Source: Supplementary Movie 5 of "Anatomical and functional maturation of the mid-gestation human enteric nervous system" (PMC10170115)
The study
The authors examine the structure of the enteric nervous system in second-trimester human fetal intestine (13-23 postconceptional weeks, PCW) and film freshly isolated intestine outside the body to assess its motility at different ages.

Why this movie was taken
It is the baseline recording, with no drug, of a 25 mm segment of duodenum from a 14 PCW fetus. The same age and region is shown with tetrodotoxin (TTX), a sodium channel blocker that inhibits neuronal activity, in the next movie. The intact tube is pinned at its mesenteric border in an organ bath of circulating carbogenated Krebs solution at 37 °C and filmed from above with a monochrome camera. There is no stain or fluorescent marker: the pale horizontal band is the intestine, and changes in its width are changes in intestinal diameter. Single panel; proximal is left, distal is right. Ten minutes of real time, recorded at 3.75 frames/s and shown at 20x speed. No printed clock or scale bar.

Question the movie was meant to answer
Does the segment's diameter change without any drug, and if so where, in which direction and how often?

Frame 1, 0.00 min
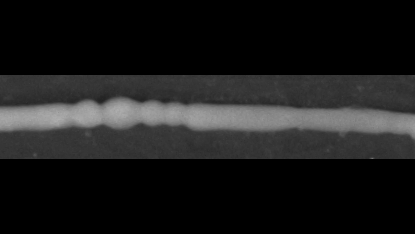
The 14 PCW duodenum is a young muscular tube whose diameter is set mainly by circular smooth muscle, which narrows the lumen when it shortens; longitudinal muscle runs along the tube outside it. From other work, embryonic gut muscle can contract by itself through calcium entry (in chick, PMC5319669). Cells carrying the Kit marker of interstitial cells of Cajal, the later slow-wave pacemakers, are found in human small bowel from 12 to 13 weeks of gestation (PMC10133055), though their presence does not show that they already pace. The same caution holds for the enteric neurons, which are present at this age but may not control movement. With no drug in the warm, oxygenated bath, this recording asks what the isolated segment does without brain or spinal input, as the reference for blocking neuronal firing with TTX.

The circular muscle already appears active in one region: in the proximal half, several narrow rings pinch the wall from both sides, leaving four rounded bulges between them. The largest bulge is wider than the neighbouring tube, probably because contents are squeezed into a stretch of relaxed wall. The far proximal end is nearly uniform, and the distal half carries no rings, only a gentle narrowing by about a fifth some two-thirds of the way along. A single frame cannot tell whether the rings are travelling, pulsing in place or held as sustained tone, nor whether nerve or muscle drives them.

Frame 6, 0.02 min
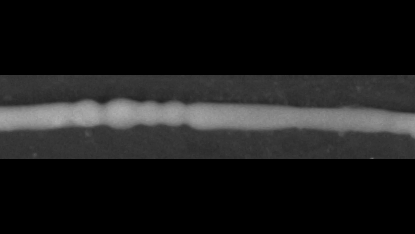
The circular muscle is actively changing its contraction pattern, so the pinched region is not simply a fixed shape of the tube. Over about a second the two distal-most rings move apart: the last shifts slightly distally, with its shoulder now farther along the wider tube, while its neighbour shifts toward the stomach end. The bulge between them lengthens and fills out. Probably one band contracted first and excitation is now spreading away from it in both directions, so that muscle shortens farther and farther from the start while the middle relaxes.

More proximally, the ring bordering the largest bulge on its distal side begins to open in place and the bulge becomes slightly narrower, while the ring on its proximal side holds. The distal half shows no new ring. This is therefore a local event, not a wave sweeping the segment. Spread through electrically coupled muscle could produce it, with or without early pacemaker input, and so could local nerve activity; the change in diameter alone does not separate these.

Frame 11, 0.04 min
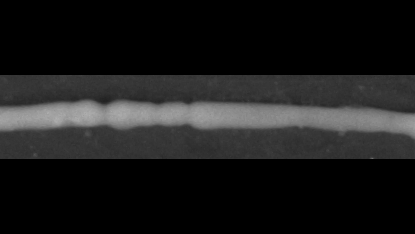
The circular muscle in one band has relaxed while its neighbours stay contracted. The ring just distal to the largest bulge has opened in place, so that bulge and the next merge into one longer chamber; this muscle let go, probably as calcium was cleared from its cells, with pressure from the contents helping to push the wall outward. Inhibitory nerve input could also relax it.

The next ring down the tube behaves differently. It keeps its depth and continues to slide toward the stomach end, while the distal-most ring has edged a little farther distally and then begins to fade. The two are still separating, which supports excitation spreading both ways from a point between them. The ring proximal to the largest bulge holds and creeps slightly distally, toward the advancing one. The downstream duodenum forms no ring. Contents are therefore being shuffled between pockets over a short stretch, with no sustained transport visible yet.

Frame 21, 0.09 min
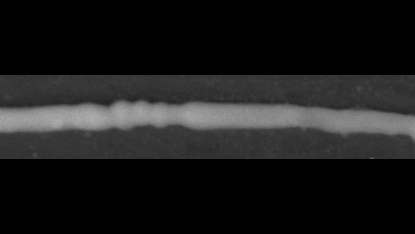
The circular muscle contracts again at the place the earlier pair of rings moved away from. A new ring closes there as the old distal-most ring fades, roughly four seconds after the start of the recording, and soon becomes the deepest narrowing in the cluster. It looks broad and lies proximal to the faded ring because it is a fresh contraction at the starting point, not the old ring moving backward.

The earlier ring that left toward the stomach end is still travelling and now lies well inside the former long chamber, and a shallower notch proximal to it divides the chamber further. From the other side, the most proximal ring creeps distally and becomes shallower. Contractions approaching each other across a cluster of small pockets would probably mix contents more than carry them along. A repeating start point with spread to both sides fits excitation in coupled muscle or an early pacemaker; local nerve input is not excluded.

In the distal half, a patch of the gently narrower stretch has darkened. Its width has hardly changed since the start, so this may be a weak contraction or a tilt of the wall.

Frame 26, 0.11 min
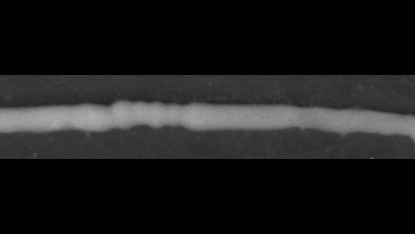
The circular muscle repeats the two-way spread. The broad new ring has split into two finer rings with a small bulge opening between them: one moves toward the stomach end and the other distally, carrying the shoulder of the wider tube with it. This is the same event seen in the first second, so the distal edge does not wander at random; it advances each time a ring runs out to it and falls back when the ring fades and the start point fires again. In embryonic chick gut, contraction likewise begins at a point and leaves as two waves in opposite directions, even with neuronal firing blocked (PMC5319669).

The ring from the earlier firing continues toward the stomach end and is nearing the middle of the cluster. The most proximal ring is still present but weaker. The pockets between are shallow, so each band probably presses only a little content into its neighbours. Poorly insulated spread through muscle is the simplest reading, but local nerve input is not ruled out.

Farther distally, the gentle narrowing keeps its width and only its shading changes, so a second contraction site remains uncertain.

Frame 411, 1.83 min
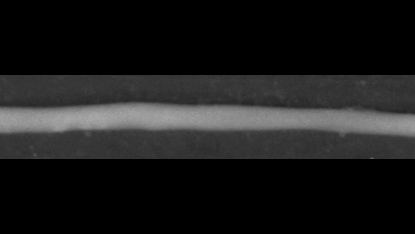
The circular muscle of the proximal half has relaxed after a gradual run-down, and the segment is now in a quiet phase. The same start point fired again at about 0.3 and 0.45 min, each time sending paired rings toward the stomach end and distally. Its rings then reached less far, until from about 0.9 min a single ring at the distal edge closed and opened in place roughly every seven and a half seconds, last strongly at 1.43 min. Spread therefore failed before the rhythm did, as expected if excitation still arose while neighbouring muscle no longer followed.

The formerly pinched wall has widened to the diameter of its neighbours, so the bands let go rather than merging into one long contraction. The gentle distal narrowing remains, so it is probably built into the tube or its mounting.

Quiet does not mean motionless. The wall still widens and narrows by a percent or two, and the tube sways, at about eight to nine cycles per minute. This closeness to the ring rhythm makes weak muscle activity, perhaps longitudinal, more likely than random bath flow. Fading muscle excitability and inhibitory nerve input both remain possible.

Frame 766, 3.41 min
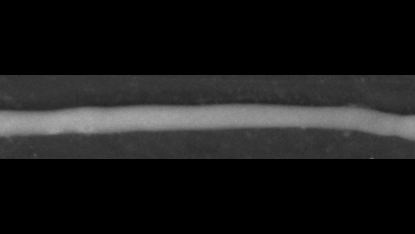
The circular muscle stays quiet along most of the segment: since the last note no deep ring has formed in the proximal half or mid-segment, and the stretch that once held several rings keeps an almost even diameter. The strong contractions are therefore intermittent, with a pause of well over a minute and a half here.

A weak rhythm goes on underneath. The tube sways at almost nine cycles per minute, and proximally the wall still narrows and widens by a percent or two at nearly the same rate, while toward mid-segment this fades out. The sway keeps the pace of the earlier rings, so it probably comes from muscle, perhaps longitudinal muscle shortening unevenly around the wall, although slow perfusion could add to it. A timer may still be running while circular muscle hardly responds.

At the distal bend, the wall has a shallow neck just before a wider end. The neck deepens and relaxes a little, and over ten to twenty seconds it shifts distally and returns. It may be weak circular contraction, but bending of the tube could also shape it. Quiet muscle alone does not show whether nerves are inhibiting it or excitation is simply too weak.

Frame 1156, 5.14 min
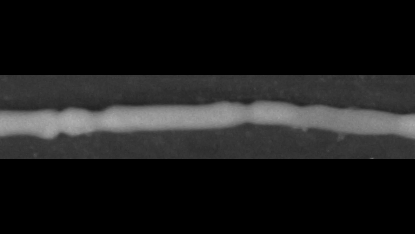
The circular muscle has left its quiet phase and now contracts at two sites, with a long, smooth stretch of open wall between them. The proximal site began first, at about 4.35 min, as a single ring; the second began at about 4.6 min some two-thirds of the way along. Each has since widened into a cluster, the distal one mainly by its border advancing toward the stomach end. Strong activity is therefore intermittent and not confined to the proximal half.

The two clusters share a pattern. At the distal site a ring closes and creeps toward the stomach end while a weaker arm goes the other way, and then a second ring closes near where the first began. In the proximal cluster, rings also leave a central point in both directions, and a pocket flattens and re-forms between them.

Both sites repeat about every seven and a half seconds, or eight per minute, over several cycles. This fits a myogenic or early pacemaker rhythm spreading from a local start, then waiting for the muscle to recover; nerve input remains possible. Neither cluster crosses the open stretch, so this probably mixes contents locally instead of carrying them distally.

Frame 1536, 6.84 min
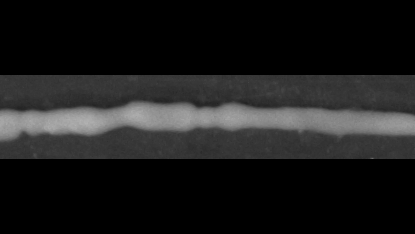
The circular muscle is now contracting over most of the proximal half and from mid-segment to about two-thirds of the way along. The smooth open stretch between the two sites has not been broken by rings, but it has shortened by more than half since the last note, because both clusters extend toward it. It is also roughly a tenth wider, probably because each cluster pushes contents into it, from opposite sides.

Each cluster still starts its rings at one point. At the distal site most of the travel is toward the stomach end: a rounded pocket swells, slides that way and shrinks as the ring behind it follows, and a new one opens distally. At the proximal site a long arm runs to the stomach end and a shorter one runs distally to the edge of the open stretch. Both repeat every 7.3 seconds or so, a little over eight cycles per minute, as they did earlier.

This steadiness over many cycles strengthens the case for rhythmic excitation. Slow waves from interstitial cells of Cajal, or pacemaking in the muscle itself, could time it through cell-to-cell coupling. Rhythm alone does not exclude nerves. The likely effect is local squeezing and mixing, not distal transport.

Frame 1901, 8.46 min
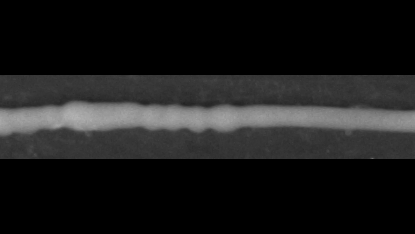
The circular muscle is now rhythmically active without a break from the proximal region to about two-thirds along, because the two clusters have joined. The open chamber between them shortened and swelled until rings from both sides reached it, and it disappeared at about 8.1 min. Its contents have probably been pressed back into the finer pockets on either side.

Rings now meet where the chamber was. Those from the distal start point travel toward the stomach end, those from the proximal one travel distally, and where two arrive together both vanish, with none passing through. In embryonic chick gut, opposing contraction waves also annihilate on meeting (PMC5319669), which is expected if muscle that has just been excited is briefly unable to respond. A third start point has appeared near the proximal end and sends rings both ways; the largest pocket lies between it and the next cluster, where the order is poor and necks deepen or fade almost in place.

Rings repeat every seven seconds or so. Several start points at similar rates favour local pacemaking in muscle or interstitial cells of Cajal, though nerves could still start or shape it. The distal third forms no ring and keeps an almost even diameter.

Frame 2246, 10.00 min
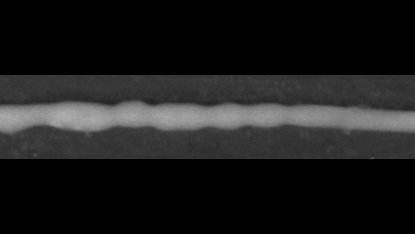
The circular muscle now contracts as ordered trains of rings running in opposite directions. From its distal edge, about two-thirds to seven-tenths along, rings and the pockets between them move together toward the stomach end, at about 0.4 mm per second if the visible tube is the 25 mm segment. From the proximal cluster another train moves distally. They meet just proximal to mid-segment and vanish there, cycle after cycle. In about seven seconds, each pocket in the distal train nearly takes its proximal neighbour's place.

The distal start point has moved slightly farther distally in the last minute, while the remaining tube beyond stays smooth. Excitation probably begins at this edge and spreads by cell-to-cell coupling, with muscle or early interstitial cells of Cajal setting the pace. The point near the proximal end still sends rings both ways. Only the stretch between it and the next train is disordered, where pockets merge and divide and necks creep slowly.

Without drug, strong contraction is therefore intermittent and, when present, rhythmic at a little over eight per minute, with rings leaving several start points in both directions. Converging trains probably mix contents rather than carry them distally. Whether this needs neuronal firing is for TTX to test.

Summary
The circular muscle of this fetal duodenum narrows the tube in short rings, and the pockets between them fill as neighbouring muscle relaxes. From 0.00 to about 0.8 min, one place in the proximal half fired repeatedly, and each firing sent a ring toward the stomach end and another distally. A single ring then pulsed in place until 1.43 min. From about 1.7 to 4.3 min no strong ring formed away from the distal end. Two new clusters then began, proximally at about 4.35 min and some two-thirds along at 4.6 min. They grew toward each other, squeezed the open stretch between them until it disappeared at about 8.1 min, and from then on their rings met and vanished just proximal to mid-segment. A third start point appeared near the proximal end.

Strong contraction is intermittent, but a weak rhythm persists. In the quiet phase the tube sways, and much of the proximal wall widens and narrows by a percent or two, at about eight to nine cycles per minute, close to the ring rate. Excitation from muscle or early interstitial cells of Cajal is a likely timer. The visible effect is probably mixing.

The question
Yes: diameter changes without drug, and the movie shows this clearly. Strong rings form from the proximal end to about seven-tenths of the visible length, each narrowing the tube by roughly a fifth. Beyond that the tube forms no deep rings; the far distal end shows weaker moving narrowings until about 8 min. There is no single direction: rings leave each start point both ways, the arm toward the stomach end is the longer one from the distal site, and rings from the proximal cluster run distally. No contraction sweeps the segment. When a site is active, rings recur every 7.0 to 7.5 s, or about 8.0 to 8.6 per minute, at several sites over many cycles.

Dependence on nerves cannot be read from this movie alone. In the companion TTX recording of the same age and region, rings were absent from most of the tube for several minutes. They then returned after about 8 min from proximal and distal sites, mostly at seven to eight per minute, and spread much as here. The pattern therefore probably does not need neuronal firing, but with one recording each, an effect on strength or timing remains possible.

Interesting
First, rings start at a few points, spread both ways and vanish on meeting. In embryonic chick gut the same is seen and is unaffected by TTX at the stages tested (PMC5319669), and a model with only spontaneously firing muscle and a recovery time produces slowly drifting start points (PMC9465477). I am confident of the pattern here; calcium imaging could show whether muscle or interstitial cells fire first, and blocking gap junctions or the ANO1 channel could test coupling and pacemaking.

Second, the period is steadier than the strength. A timer may run continuously while muscle excitability or calcium entry decides whether a ring forms, since the early rings stopped spreading before they stopped recurring. I am moderately sure; sway could feed into the small width changes, and voltage or calcium imaging in the quiet phase would settle it.

Third, the distal third forms almost no deep rings. Its muscle may be less excitable, less mature or inhibited, although dissection or mounting could also explain it; the gentle narrowing at its start is there from the first frame. I am sure of the pattern but not its meaning. More specimens, local stimulation, staining for muscle and interstitial cells, and blocking inhibitory transmission would help.

